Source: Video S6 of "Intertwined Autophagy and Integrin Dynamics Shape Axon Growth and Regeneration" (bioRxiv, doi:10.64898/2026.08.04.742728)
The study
The authors culture explants of dorsal root ganglia from adult mice carrying a tandem RFP/EGFP-LC3B reporter and film vesicles in the axons, uninjured, after cutting, or after drug treatment. With this reporter, autophagosomes show both EGFP and RFP; autolysosomes show RFP only. β1 integrin can be labelled live with a far-red (Alexa 647) antibody.

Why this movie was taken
It belongs to the description of uninjured axons, three days in culture. Axons were imaged in two sessions 2 h apart and classed as growing or static; arrows label one of each. The movie itself covers only 2 min, spinning disk confocal, 1 frame per second, printed clock 00:00 to 01:59 (min:s). One panel, a single channel in inverted grey (dark = bright signal). The channel is not labelled: probably LC3-RFP, but β1 integrin or EGFP cannot be excluded. Which of the two sessions it comes from is not stated. Scale bar 25 µm. The analysed region is about the last 100 µm of each axon.

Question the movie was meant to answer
How do labelled vesicles in the distal axon behave over 2 min, and does this differ between the growing and the static axon?

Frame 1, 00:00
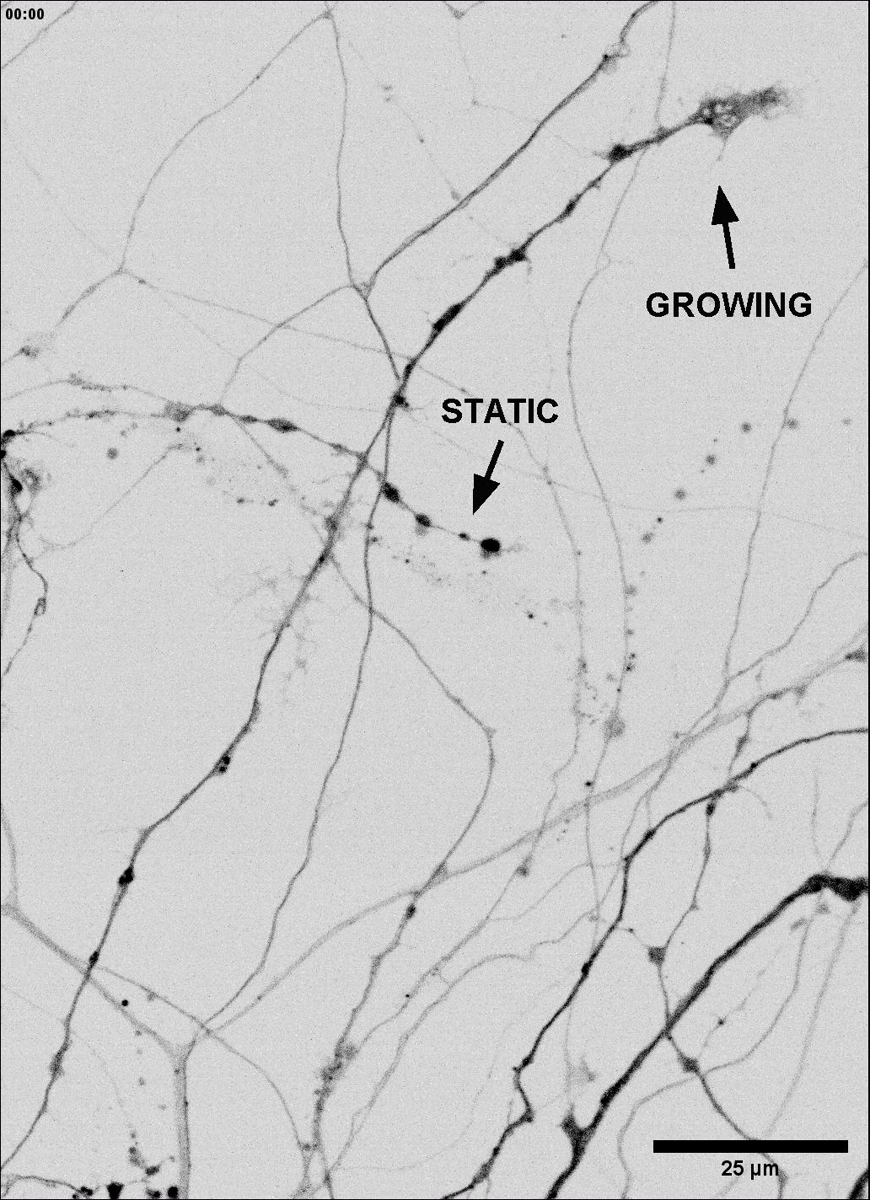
These are axons of adult mouse sensory neurons regrowing from a ganglion explant, each extending through a tip that must balance membrane delivery, adhesion and recycling. In other neurons, autophagosomes form largely near the axon tip, where lipidated LC3 coats their membranes. Dynein then carries them along microtubules toward the soma while they fuse with late endosomes and lysosomes; acidification quenches EGFP but spares RFP. The movie asks whether this vesicle traffic differs between an advancing and a stalled axon. At typical transport speeds, 2 min allows tens of micrometres of vesicle travel but very little axon elongation, so the growth labels rest on the 2 h comparison.

The growing axon now ends in a broad, ragged growth cone, whose pale, ringed compartments are probably vacuoles or large endosomes excluding the label. Its shaft carries dense swellings, probably varicosities where organelles gather. The static axon thins between beads and ends in a compact, strongly labelled bulb without an obvious spread lamella, which suggests cargo accumulating at a stalled tip. If this is LC3-RFP, the even shaft signal is probably cytosolic LC3, and the puncta could be autophagosomes or autolysosomes; one channel cannot separate them. Direction of movement is not yet known.

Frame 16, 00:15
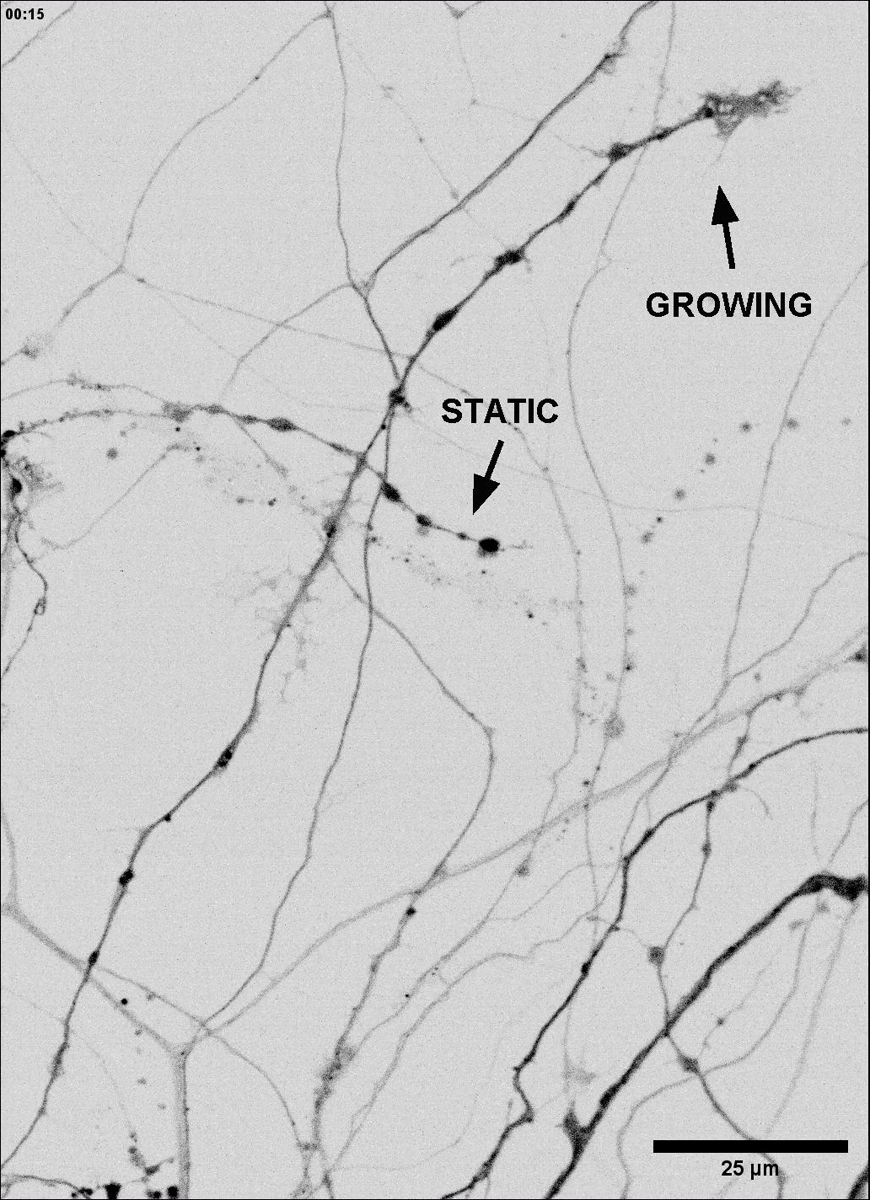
The growing axon carries cargo in both directions, while the static axon's larger deposits stay put. In the growing shaft, a dense spot moves about 5 µm somaward and by 00:09 reaches the swelling where a thin neighbouring neurite crosses the shaft. Within 1-2 s a compact punctum emerges on the soma side, runs about 4 µm and pauses. It is probably the same organelle passing through, with a net speed near 0.5-0.8 µm/s and a direction consistent with dynein.

Other cargo runs tipward, probably on kinesin. A spot leaves the swelling about 12 µm behind the growth cone's neck and covers about 4-5 µm in 4 s. More than 100 µm behind the tip, a piece detaches from a dense store at 00:07, runs about 7 µm in 5 s past a bend in the axon, and stops. These swellings therefore release organelles rather than simply store them, and the one distal to the neurite contact becomes more compact.

The growth cone rearranges its pale compartments, and the dense spot at its neck, present from the start, shifts about 1 µm rather than entering the shaft. The static bulb and beads keep their places, but about 60 µm behind its tip a small spot creeps 4-5 µm somaward. This axon therefore probably still moves some cargo, unless the spot belongs to a neighbouring growth cone's process nearby.

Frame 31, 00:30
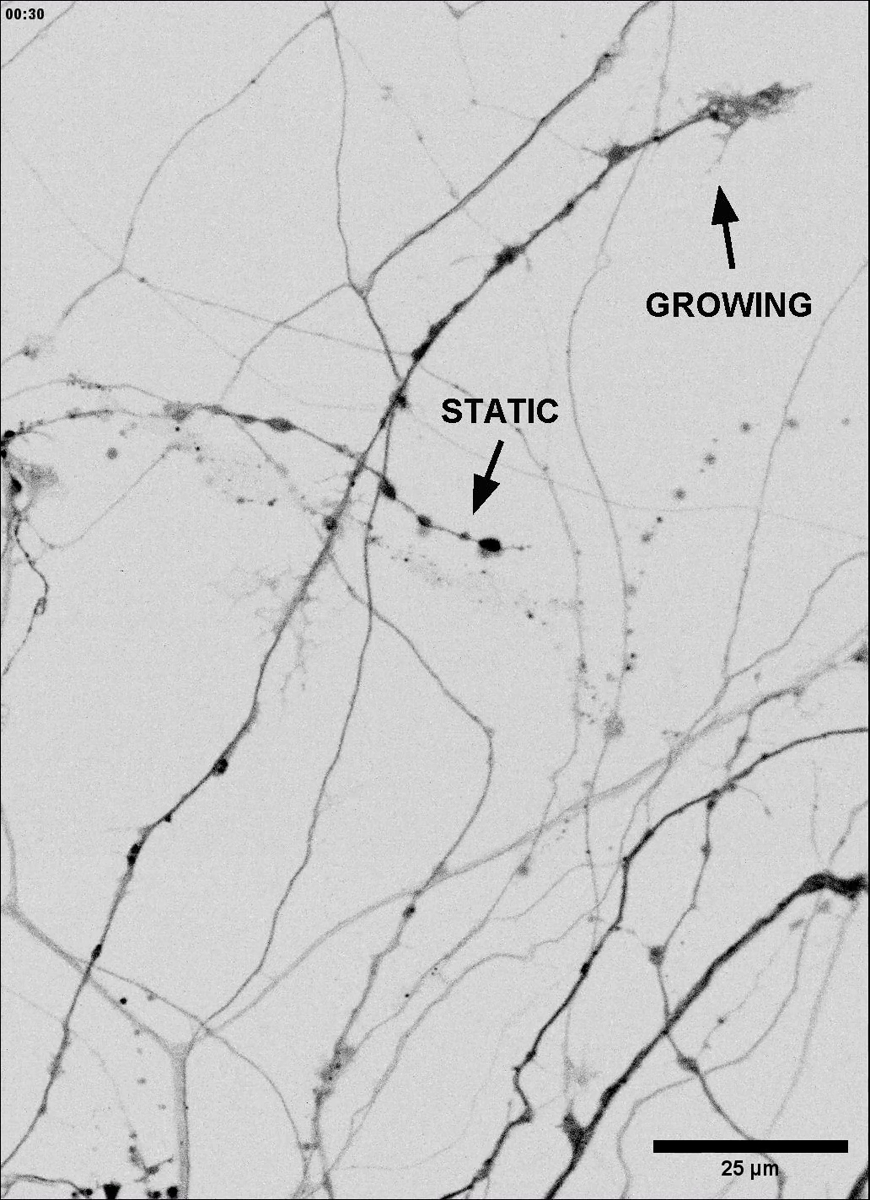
The growing axon now moves a large packet of material toward the soma, so this swelling is a mobile load rather than a fixed varicosity. The dense swelling just distal to the neurite contact, which had been compacting, stretches along the shaft. Its dense leading end advances about 5 µm proximally (roughly 0.35 µm/s) and leaves fainter material behind. Several organelles are probably being drawn out together by dynein, with some lagging; flow of local axoplasm is an alternative. The small punctum that had paused proximal to the contact sets off again and passes the crossing with the static axon at about 00:21. A second load leaves the contact swelling at about 00:22 and lies some 4 µm somaward by 00:30.

Much farther back, beyond the distal 100 µm, a dense deposit creeps about 3 µm toward the tip, probably pulled by kinesin. The two swellings nearer the growth cone stay put, so cargo moves in bouts. The cone's leading fringe reaches roughly 1.5 µm farther forward.

The static axon's bulb barely shifts and its bead just distal to the crossing slips only about 0.5 µm somaward, still consistent with retention. The small spot about 60 µm behind its tip turns back and moves about 3 µm tipward.

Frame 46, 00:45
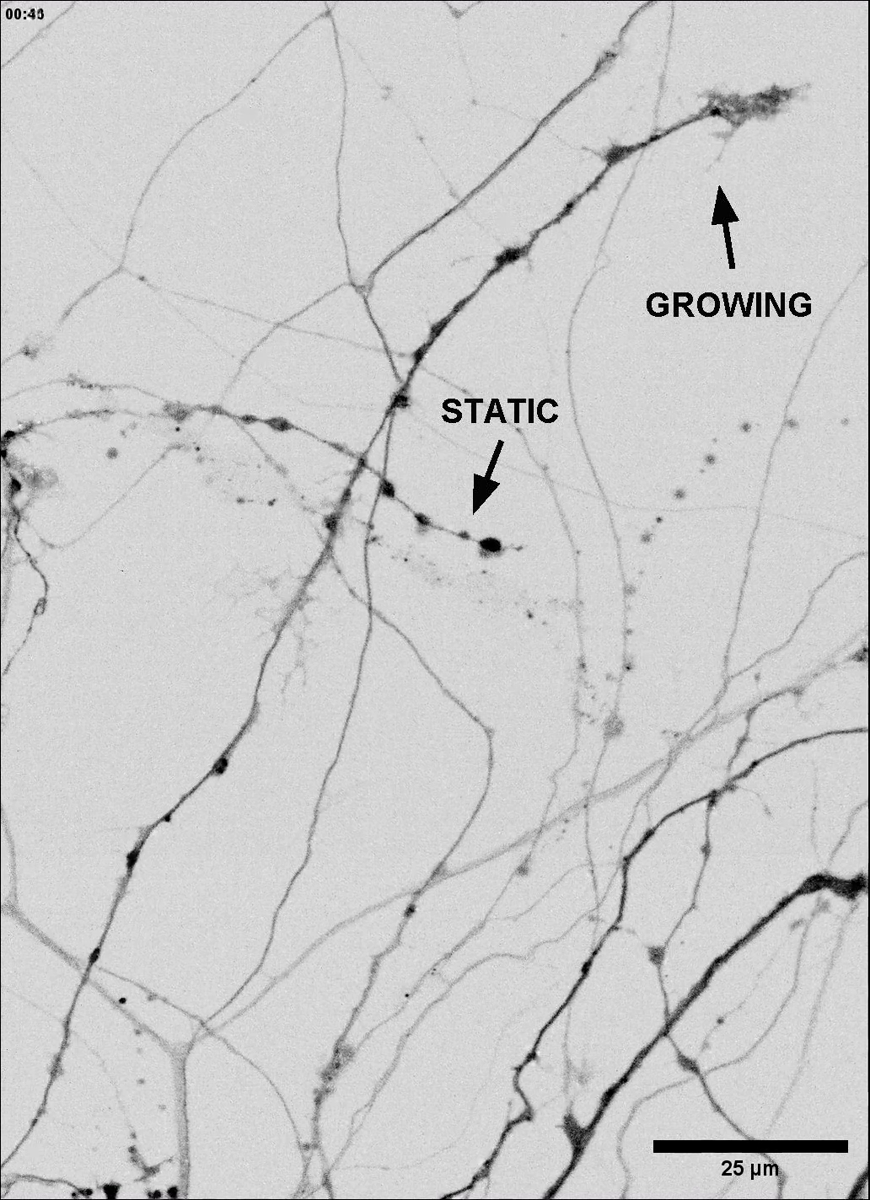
The growing axon keeps sending its packet toward the soma, but now breaks it up as it goes. The dense leading end found earlier draws out into a thin streak that reaches the swelling at the neurite contact within about 10 s, leaving a smaller deposit and a separate lagging one behind. Cargo is therefore probably several organelles, each with its own balance of dynein pulling and pausing, rather than one large body. Axoplasmic flow is still possible, but the lagging material argues against simple bulk flow. The contact swelling gains only about a tenth in signal, so part of what arrives may stay while the rest passes on.

The load that had left this swelling reaches the crossing with the static axon at about 00:35 and comes out on the soma side, some 6-7 µm past the crossing by 00:45. Its continuous path, at roughly 0.6 µm/s with a short pause, places it in the growing axon. In the static axon, the bead just distal to the crossing shrinks slightly, hinting at some local redistribution, while the terminal bulb holds its place and load. The growth cone's neck stays put; one pale compartment beside it stays clear while others blur.

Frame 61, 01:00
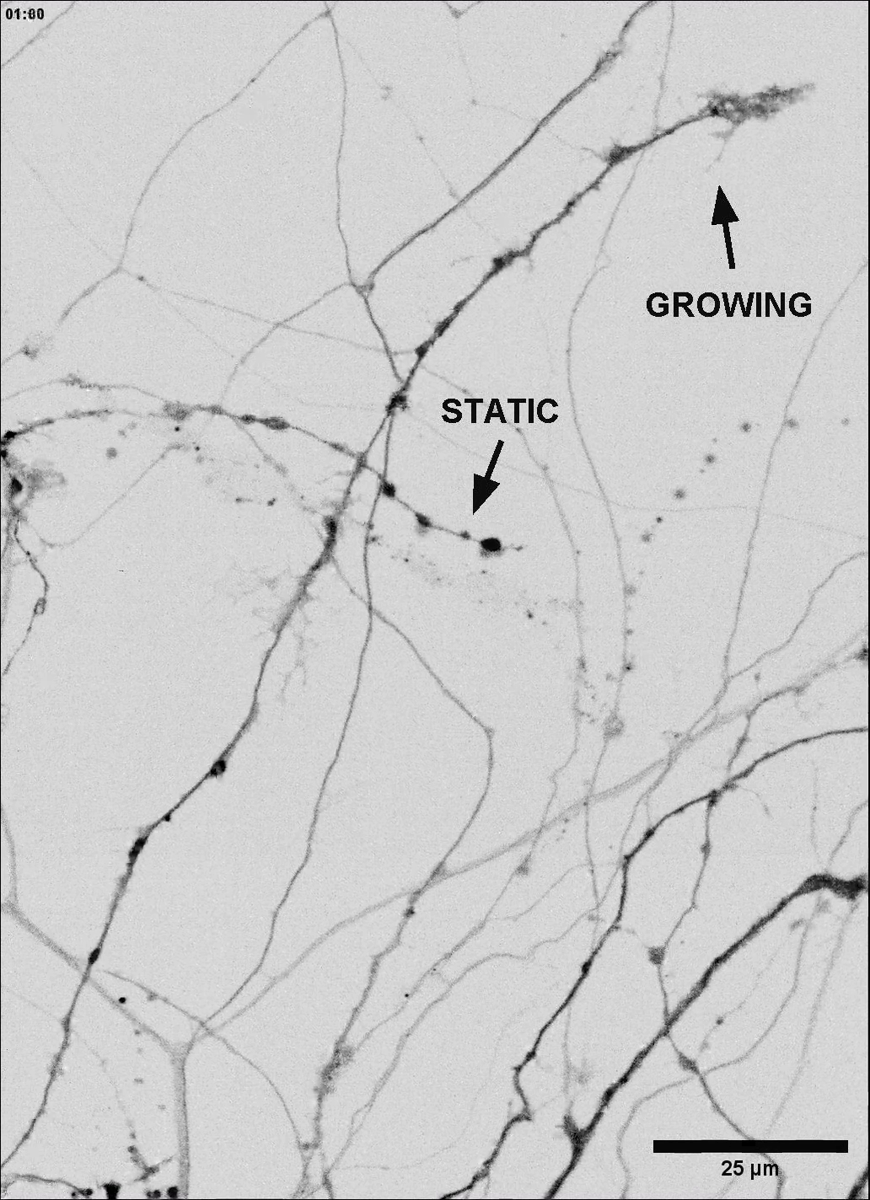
The growing axon passes cargo across the crossing and on toward the soma, while loosening its stores nearer the tip. The load that had crossed the static axon joins the swelling just proximal to the crossing by about 00:50, and this swelling becomes longer and denser. At once a compact spot lies about 5-6 µm farther somaward, waits there for some 8 s, and begins to stretch somaward by 00:59. The swelling therefore probably takes in organelles from the tip and releases others, though whether the same organelle leaves cannot be told.

Distal to the neurite contact, the two deposits left behind barely advance; the farther one spreads into a chain of small beads, so this cargo has probably stalled while its organelles separate. The next swelling toward the tip stretches, thins and slips up to about 1 µm proximally, perhaps releasing retained cargo gradually.

The growth cone's leading fringe extends another 0.5-1 µm, probably fluctuating protrusion rather than proof of sustained advance. The static axon still holds its terminal bulb, although its bead proximal to the crossing flattens and shifts slightly somaward, so retention is not absolute immobility.

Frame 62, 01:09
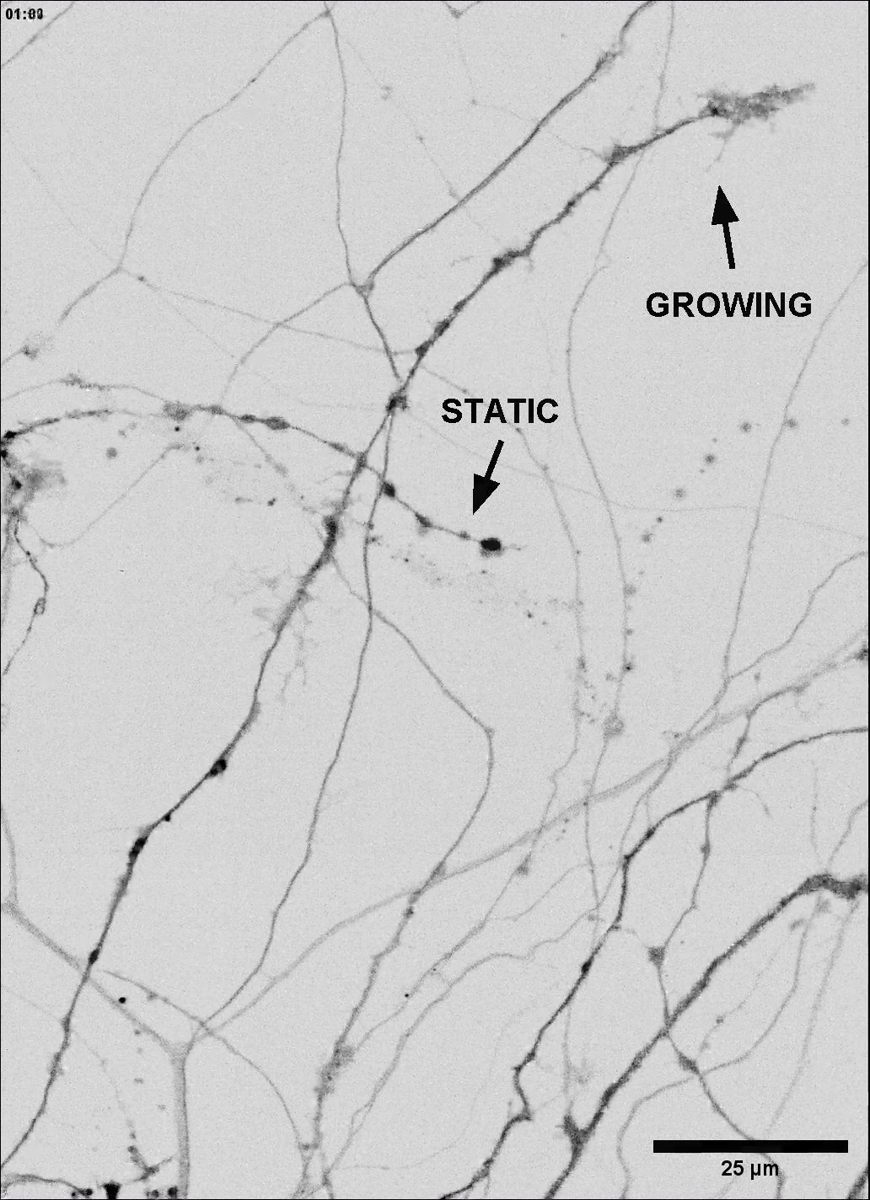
Neither axon visibly changes over this step, which lasts only about 1 s, too short to show whether cargo has paused. At the packet's earlier speed of about 0.35 µm/s, cargo would move well under 1 µm. In the growing axon, the beaded remnants distal to the neurite contact, the stretched swelling nearer the tip and the swelling proximal to the crossing all keep their places, and the material stretching somaward from the last of these cannot be placed precisely. Small vesicles moving through the dense shaft could be missed.

The growth cone and the static axon's terminal bulb also hold position, which says little about how the two axons differ. The neighbouring thick axons pale by roughly a quarter to a third along their whole length in this one step, too uniformly and too fast for vesicle export, so this is an imaging change rather than lost label.

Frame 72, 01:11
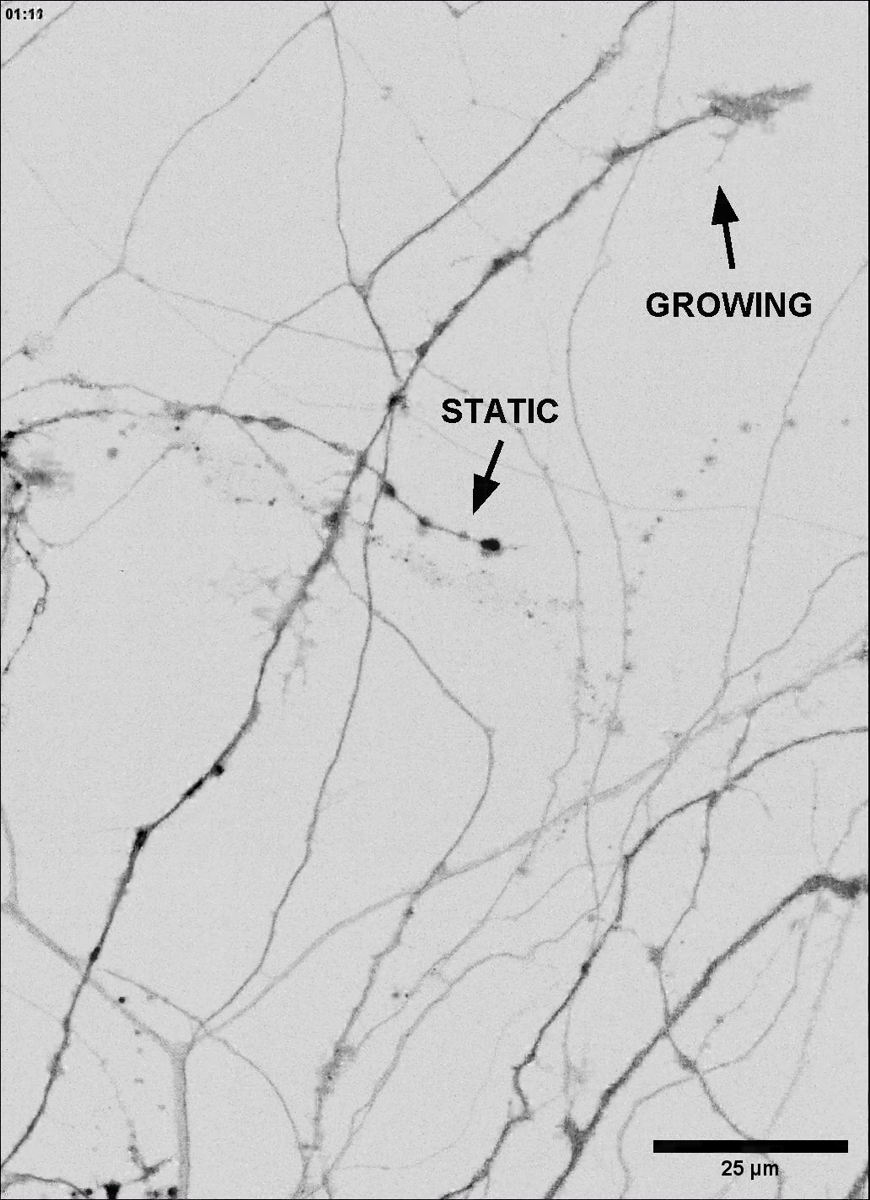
The growing axon runs cargo somaward past the site of the fine side protrusions while moving other cargo tipward farther back. A small spot, probably released from just proximal to the swelling beyond the static-axon crossing, appears among the side protrusions at 01:02-01:04. It leaves them by 01:06 and is about 6 µm farther somaward by 01:10, at more than 1 µm/s and so probably on dynein. The swelling itself shrinks and pales, and a more diffuse load moves off slowly behind the spot.

More than 100 µm behind the tip, the punctum that had waited between the two dense stores restarts at about 01:06 and runs 4-5 µm tipward in about 2 s. The more distal store meanwhile draws out material on its soma side, so the two meet in a streak about 3-4 µm long. The proximal store shifts about 1 µm tipward. Kinesin and dynein are therefore probably acting on neighbouring organelles within a few micrometres of axon. Farther back still, another load travels tipward into view.

The growth cone's neck holds position. The static bulb keeps its load, again consistent with retention.

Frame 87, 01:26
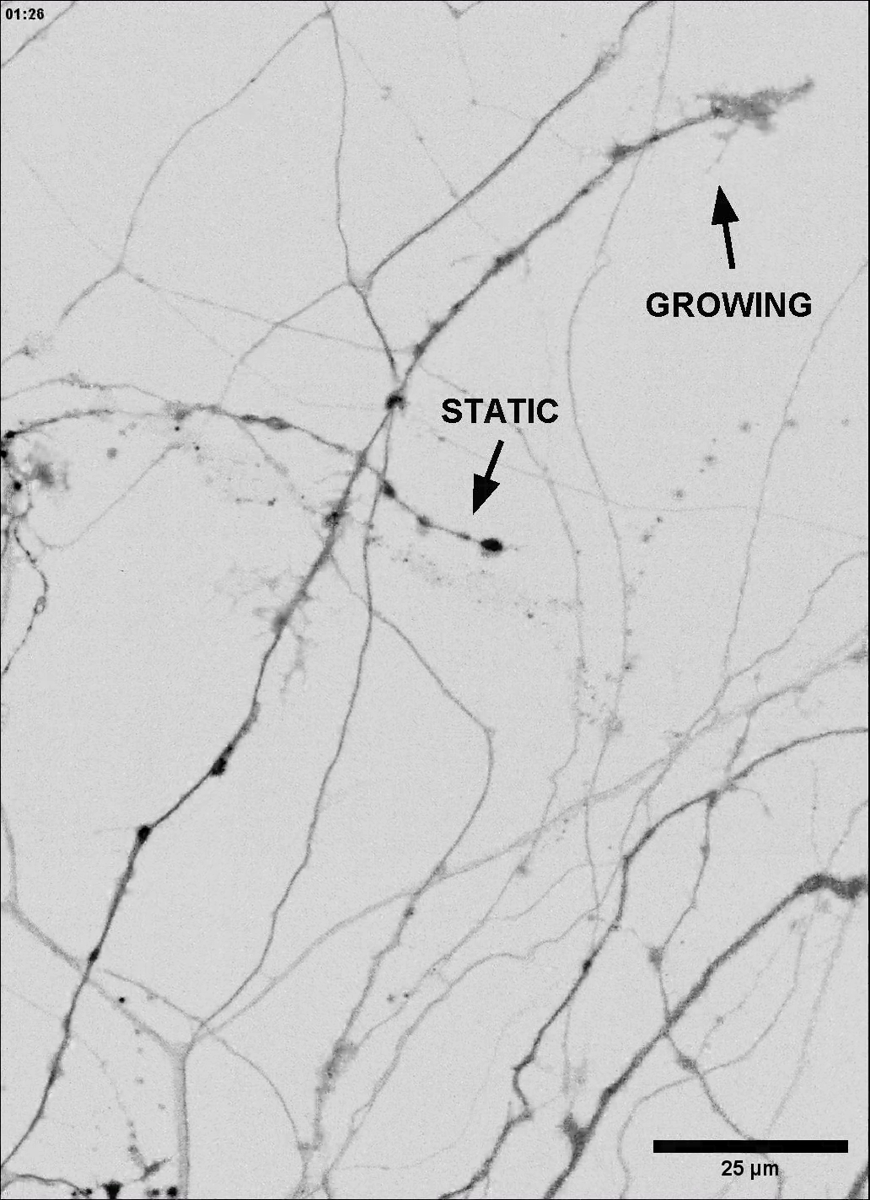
The growing axon carries cargo in both directions, and its distal store, more than 100 µm behind the tip, gathers cargo from both sides. The streak on the store's soma side draws back tipward about 3 µm and merges with it by 01:16, near 0.7-1 µm/s. From the tip side, the fast spot pauses in the shaft from 01:12 to about 01:20, then runs on and stops against the store at about 01:24. The store stays larger and darker to 01:26, so it probably captures organelles by docking, or by fusion if these are autolysosomes.

Closer to the tip, the diffuse load proximal to the crossing with the static axon moves about 8 µm somaward, near 0.5 µm/s, slowing where the shaft bears fine side protrusions. This is a dynein-like speed and supports release from the swelling there. Behind both stores, another load continues tipward at about 0.5 µm/s, so outward traffic also supplies this axon.

The growth cone's neck does not advance. The static axon keeps its terminal bulb and beads in place, again consistent with retention.

